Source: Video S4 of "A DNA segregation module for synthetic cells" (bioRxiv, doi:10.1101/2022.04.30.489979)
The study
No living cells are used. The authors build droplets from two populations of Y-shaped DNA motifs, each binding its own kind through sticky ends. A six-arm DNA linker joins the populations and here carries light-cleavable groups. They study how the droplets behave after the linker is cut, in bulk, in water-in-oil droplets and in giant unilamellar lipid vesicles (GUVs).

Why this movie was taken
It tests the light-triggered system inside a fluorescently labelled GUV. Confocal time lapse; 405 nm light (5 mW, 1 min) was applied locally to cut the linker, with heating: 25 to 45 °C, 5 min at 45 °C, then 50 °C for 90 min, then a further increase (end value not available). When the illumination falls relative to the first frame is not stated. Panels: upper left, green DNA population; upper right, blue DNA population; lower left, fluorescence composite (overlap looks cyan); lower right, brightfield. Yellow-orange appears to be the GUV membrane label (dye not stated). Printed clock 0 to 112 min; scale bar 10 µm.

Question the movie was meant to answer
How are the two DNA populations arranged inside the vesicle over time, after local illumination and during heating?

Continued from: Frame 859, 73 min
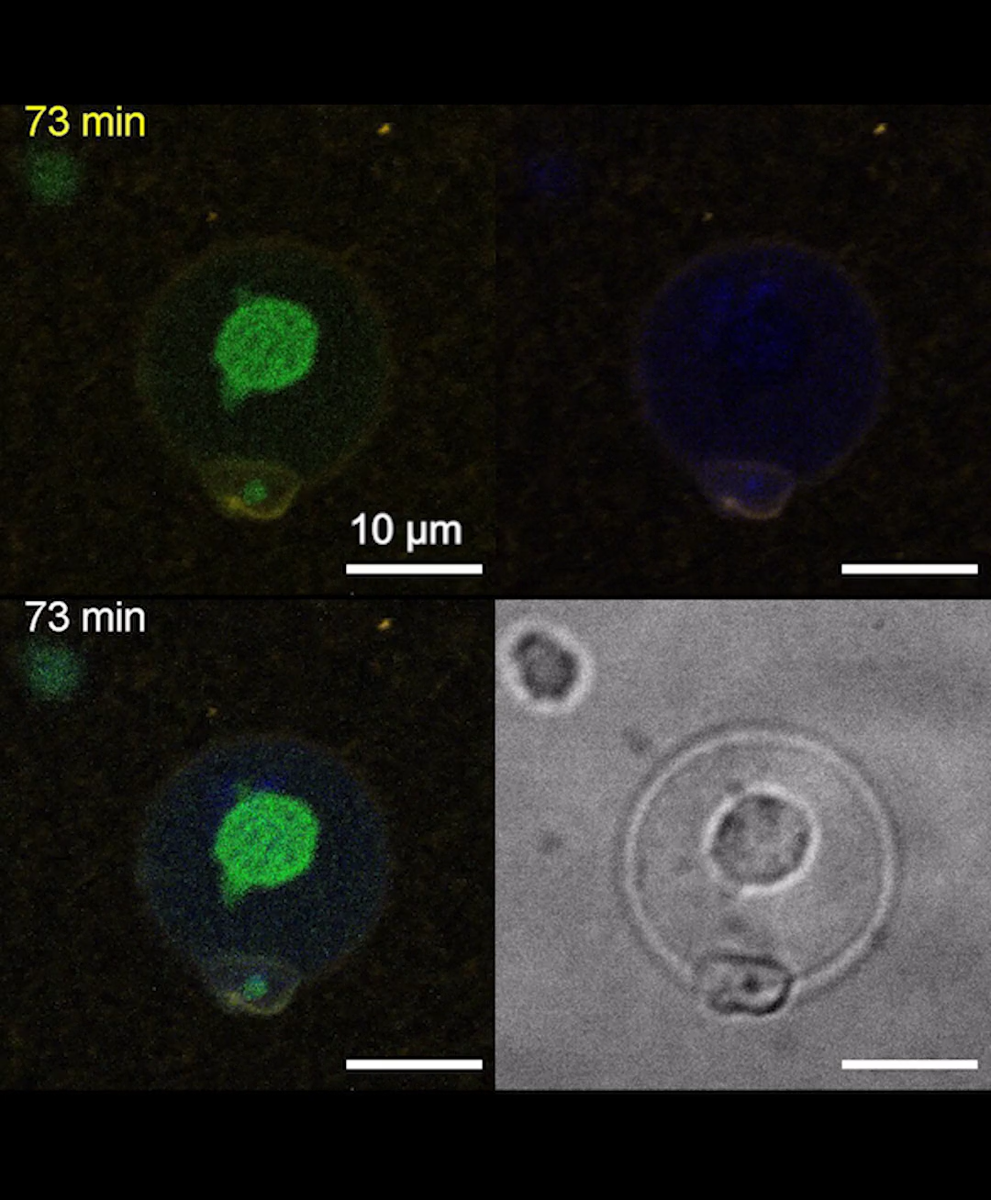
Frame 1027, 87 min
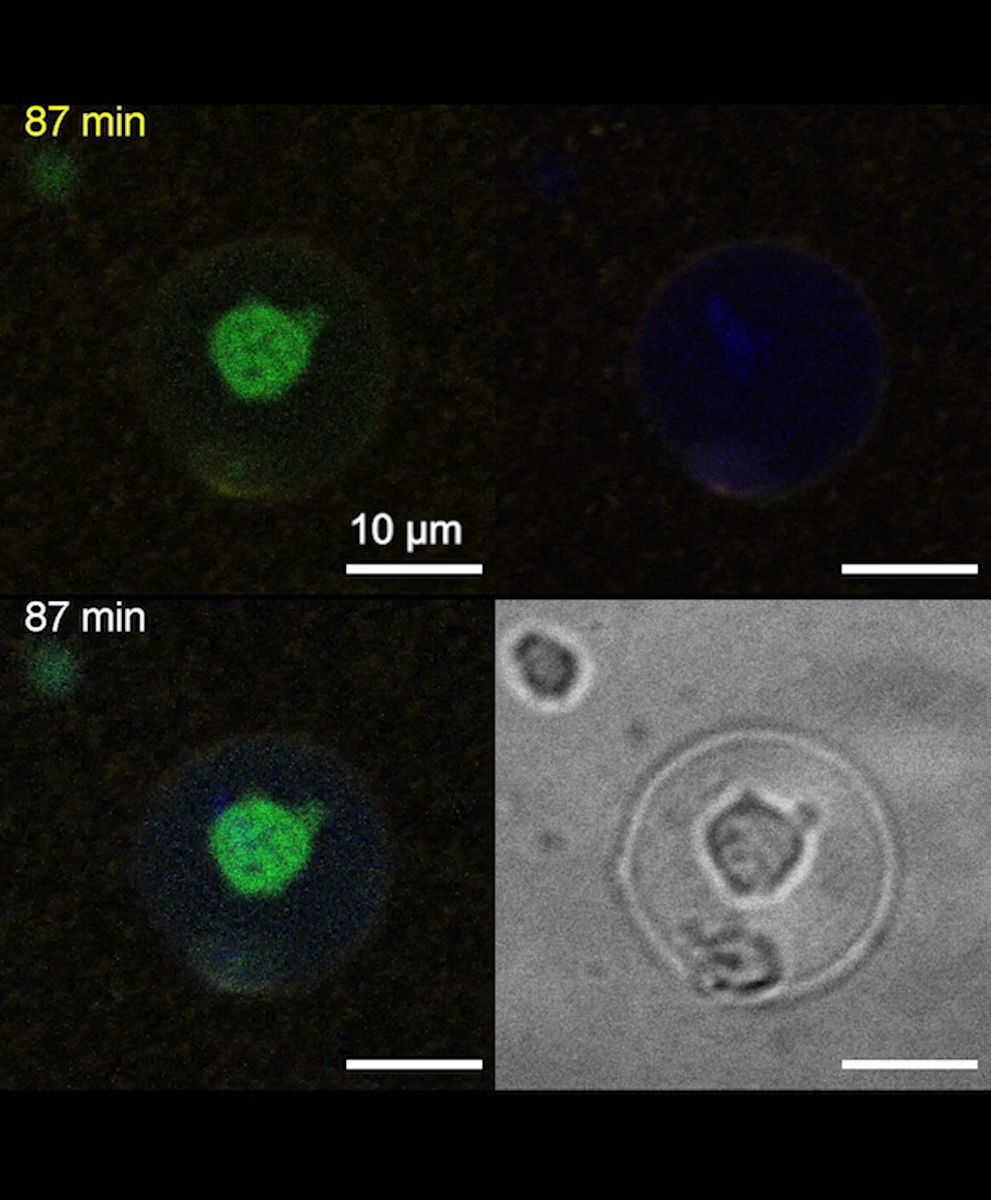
The condensate is keeping its second population as a loose cap on one side of the first-population core. From 75 to 84 min this cap swings between the core's membrane-facing side and its flank, gathering and spreading without detaching. That suggests like-with-like binding holds it together, while residual linker or weak attraction keeps it against the core.

By 87 min a second-population streak runs from the edge across the core's image. It is probably a sheet turned over the core or a pocket within it, and remixing is less likely because most of the core shows no matching rise. Away from the cap, the core's rind holds less second-population signal than the lumen, so first-population DNA now excludes it there; deeper spots still carry some.

The core shrinks slightly further, to about 7 µm. Its 73 min projection soon leaves view without enlarging it, and a thin satellite then appears on another side from about 85 min, favouring rotation over fusion. Brightfield is angular again, so the adhering bodies still prevent a round assembly.

The small vesicle moves across the large vesicle's face. Its first-population spot stands alone through much of 78 to 86 min, blinking out at 84 and again by 87 min, so sectioning explains its disappearances, although sorting fits its lone appearance.

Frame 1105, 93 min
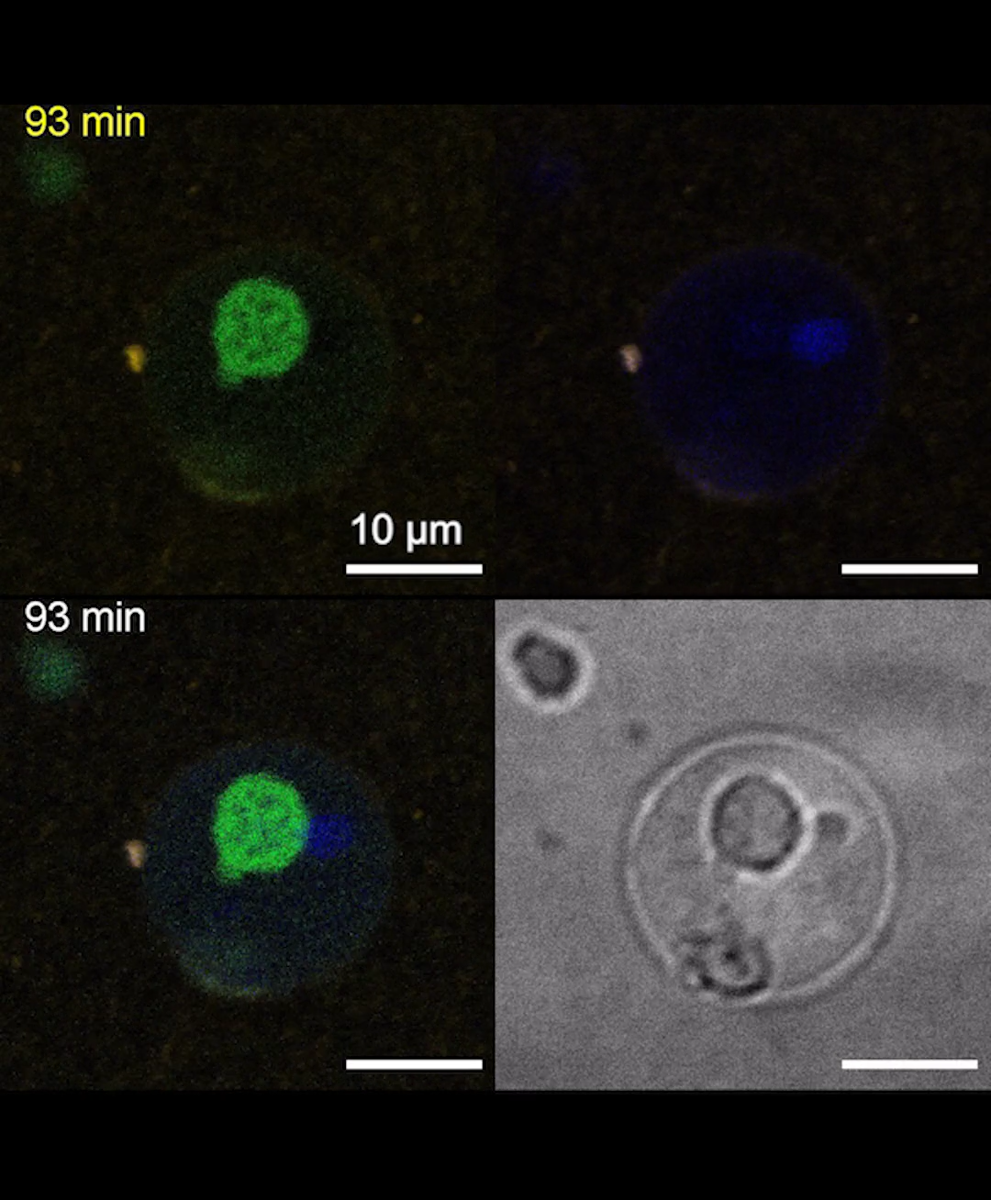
The second population is gathering from a loose cap and streak into a compact, rounded lobe about 4 µm across, still attached to the first-population core. By 93 min, brightfield shows the lobe as a body beside the core. Like-with-like binding in motifs loosened by heat probably lets this network flow and reduce its surface, although a better-centred optical section could also make it look more compact. Continued contact suggests residual linker or weak attraction.

The assembly turns as one. From 88 to 93 min the second-population lobe and a first-population knob both swing around the core in the same sense, with the largest step between 91 and 92 min. The 87 min streak turns with the lobe, so it was probably the lobe's extension over or into the core.

The core, about 7 µm wide, looks rounder and keeps only faint second-population signal, so separation is clearer but incomplete. At 92 min the small vesicle again shows adjacent spots of each population, supporting sorting there.

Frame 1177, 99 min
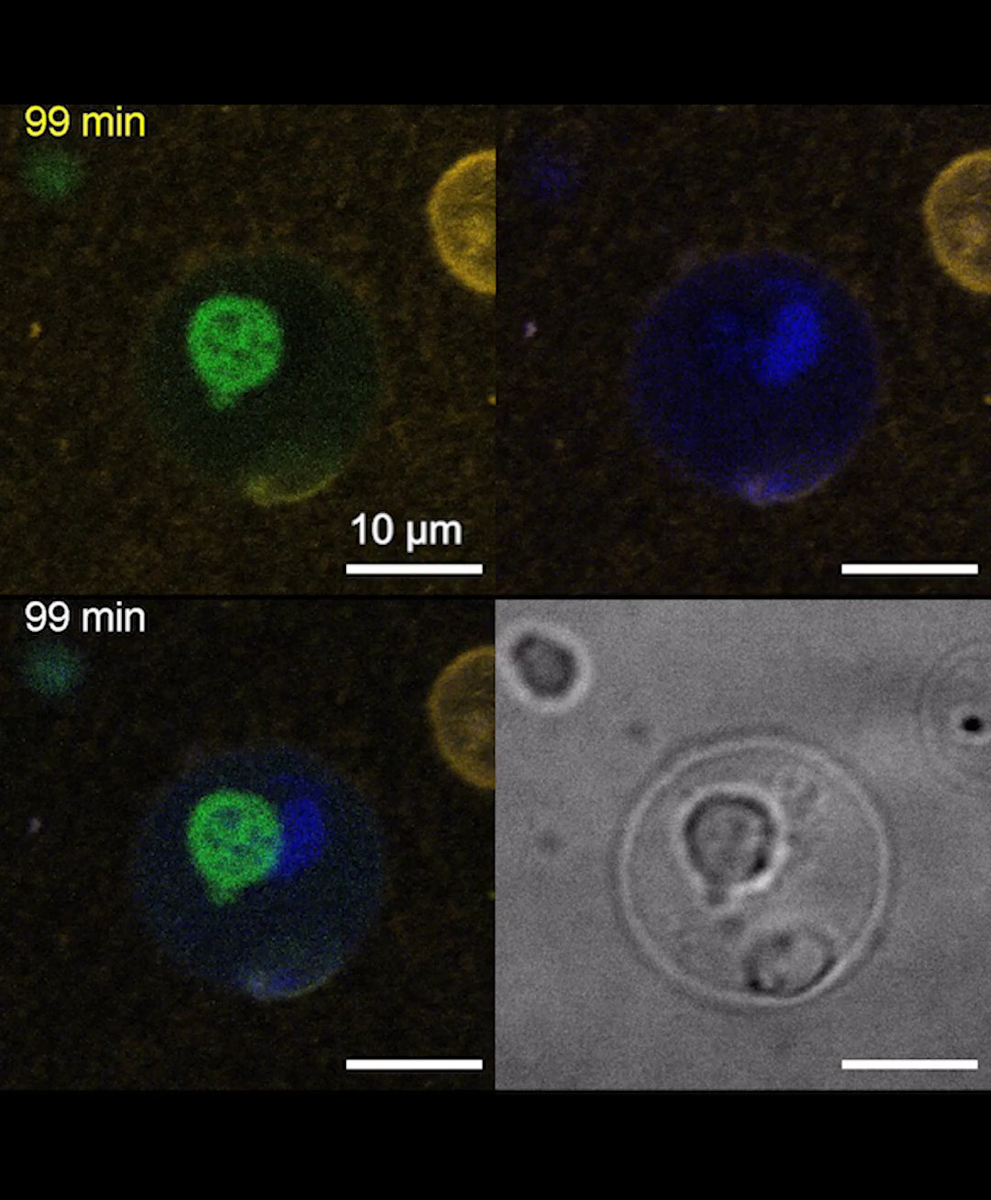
The second-population lobe proves loose and deformable rather than settled. It stretches along the first-population core by 94 min, dims and shows as patches over or below the core at 96 to 97 min, then returns by 99 min as a spread mass roughly 7 by 4 µm against the core's flank. The compact lobe at 93 min was therefore at least partly a matter of orientation, not lasting rounding.

The core stays about 7 µm wide, and its fine internal speckle gives way to fewer, more distinct gaps in the first population, clearest from about 96 min. Small pockets are probably merging as heat loosens the network. Second-population signal inside the core is higher where the first population is lower, so the gaps probably hold trapped second-population DNA rather than only solvent. The first-population knob disappears and returns without enlarging the core, favouring rotation.

All fluorescence backgrounds jump together at 98 min, and second-population signal rises by the same factor in the lumen and in the stationary body outside. The brighter haze is therefore a change in detection, not a burst of dissolution. The small vesicle, still carrying DNA signal, slides along the intact rim.

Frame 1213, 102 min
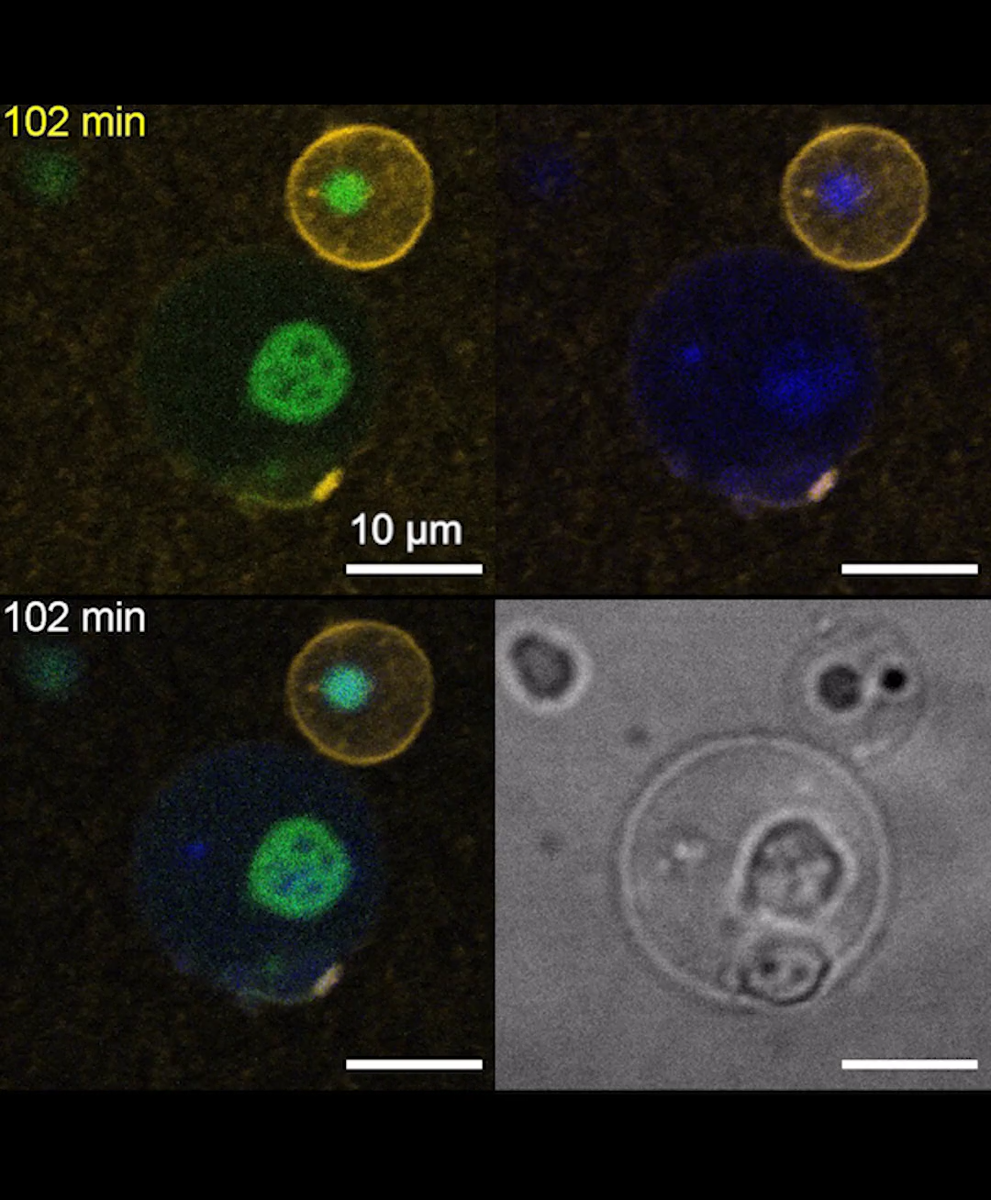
The first-population core is coarsening internally, and some of its pockets probably hold second-population DNA. Between 99 and 102 min it moves about 5 µm through the lumen and shows several distinct, rounded gaps. The second population dims on the flank and now overlaps the core, partly matching those gaps. This fits like-with-like binding purifying domains inside a heat-softened network, although a lobe turned above or below the core could add blurred signal.

A small second-population patch now lies several micrometres from the core, alongside small brightfield bodies, so some of this material can detach, as the first-population satellites did.

A neighbouring vesicle about 10 µm across drifts in beside the large one, carrying a compact condensate with both populations still overlapping and little evident haze. The DNA body that has sat outside the vesicle since about 27 min also still overlaps in both signals, though it is blurred. Presumably both were heated alike but drifted in from outside the field, so they suggest that warming alone does not cause demixing and that linker cleavage matters. Their light history is unknown, and the neighbour's changing signal ratio probably reflects focus.

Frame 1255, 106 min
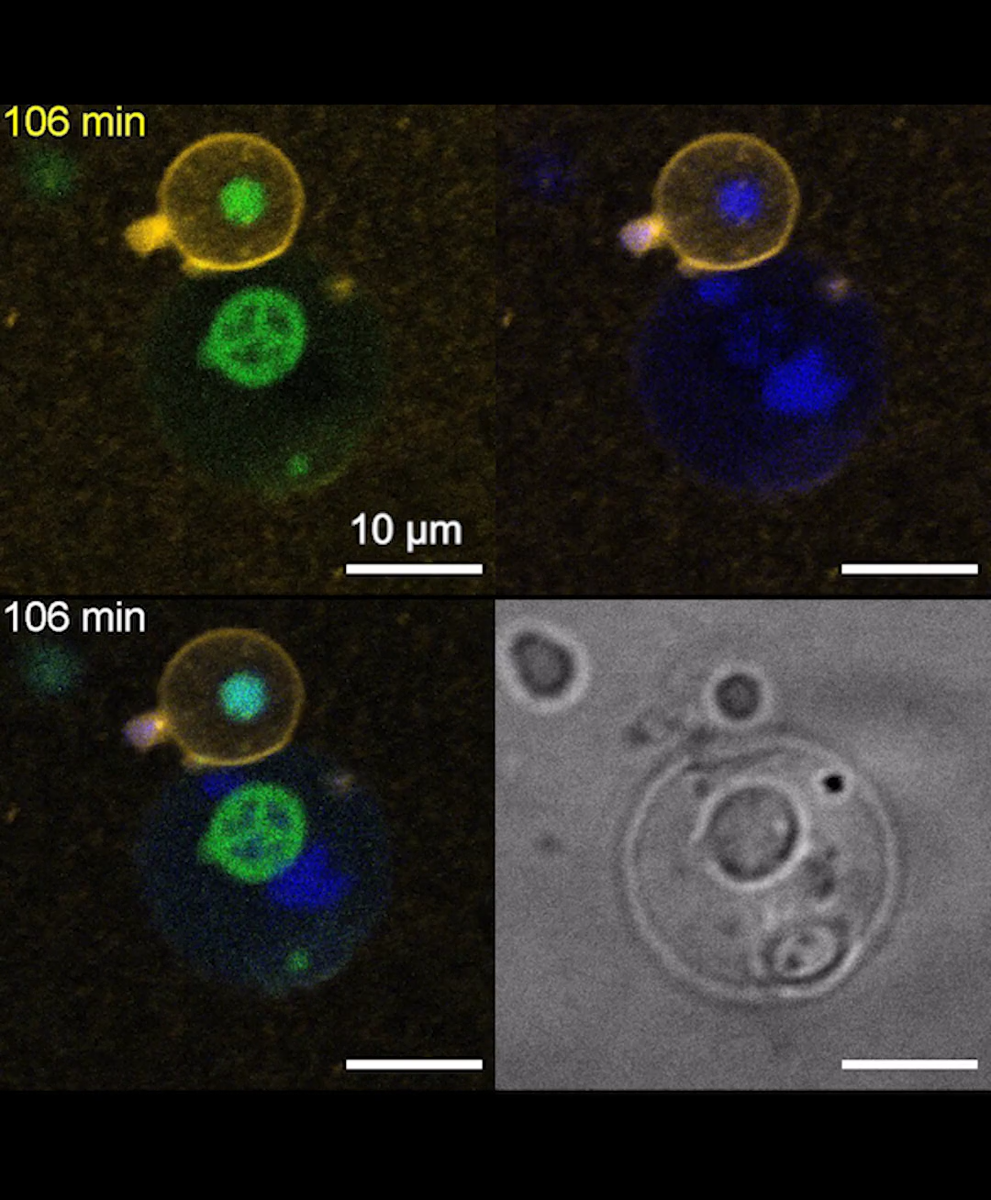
The first-population core is purifying from within, as its pockets become fewer and larger. By 106 min several broad gaps are separated by thin first-population struts, while the core stays about 7 µm wide. Faint second-population patches match the gaps even though the main second-population lobe now lies beside the core. This makes blur from an overlapping lobe less likely and favours trapped second-population DNA. Heat-loosened motifs probably exchange fast enough for like-with-like domains to merge, though some gaps may hold mostly solvent.

The second population also regathers outside, from a diffuse flank cap at 103 min to a bright lobe roughly 6 by 5 µm that still touches the core. Rotation into focus probably contributes. A separate fragment, probably the one seen at 102 min, travels near the membrane without rejoining the lobe. A first-population knob persists on the core without fully merging.

The neighbouring vesicle's condensate stays compact and mixed. Its signal ratio shifts and returns, fitting focus rather than demixing.

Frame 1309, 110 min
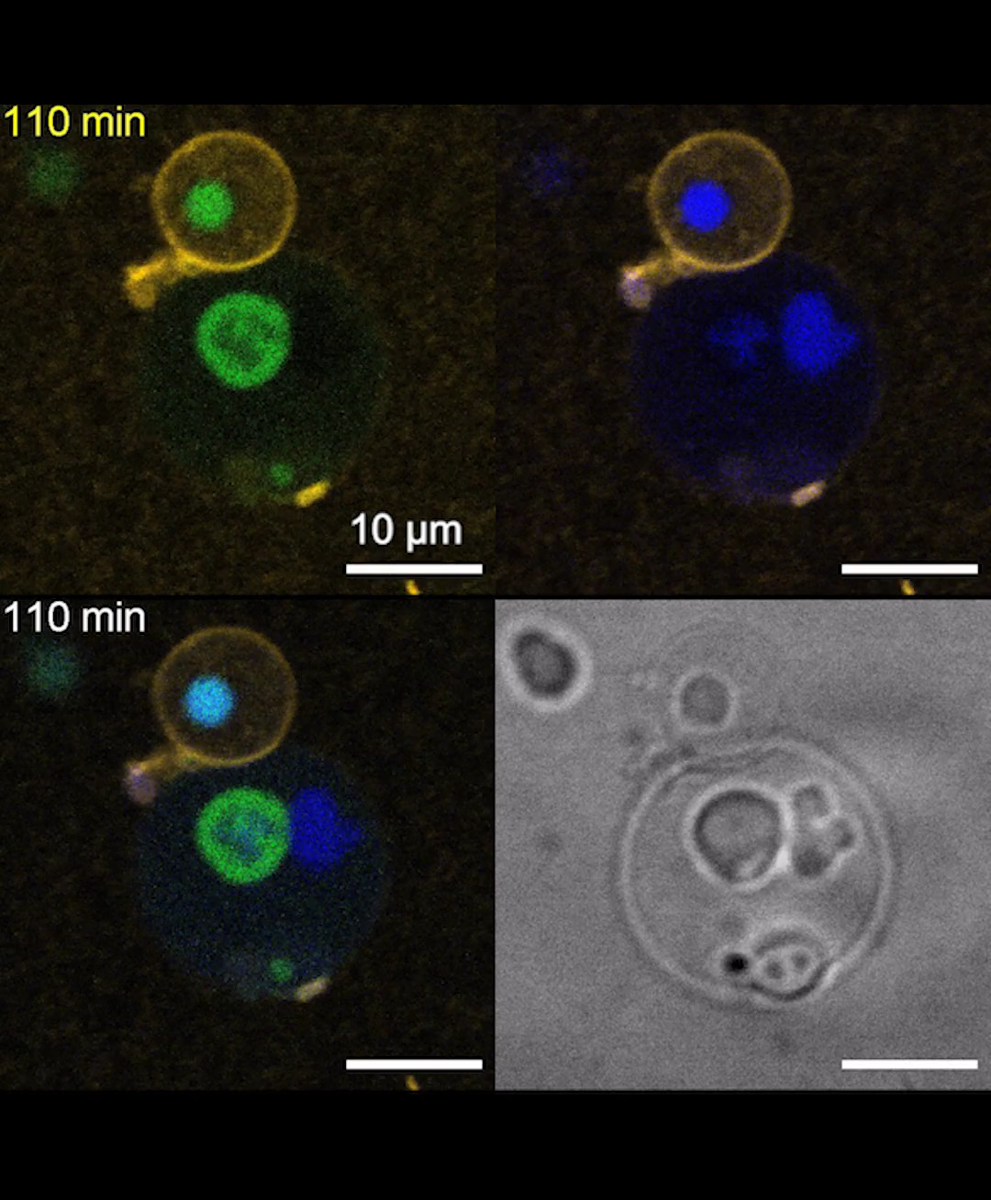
The first-population core is coarsening toward a shell around trapped second-population DNA. Separate pockets persist through 108 to 109 min, then by 110 min a continuous first-population rim about 1.5 µm thick surrounds an irregular, partly strutted centre that holds a star-shaped second-population patch. The close match strengthens the case that the pockets are DNA-filled rather than mostly solvent. Merging cuts unfavourable contact between the populations, but the shell probably keeps the inner material from joining the outer lobe. A different section through connected pockets could look similar.

The second-population lobe swings around the core and stays attached. Brightfield shows it as a lobulated body, so it has not relaxed into a sphere. The core, still about 7 µm wide, has lost its knob from view, through fusion or rotation.

The small vesicle shows adjacent spots of each population at 108 to 109 min, and brightfield resolves two bodies inside it by 110 min, firmly supporting sorting there. The neighbouring vesicle's condensate stays compact and mixed.

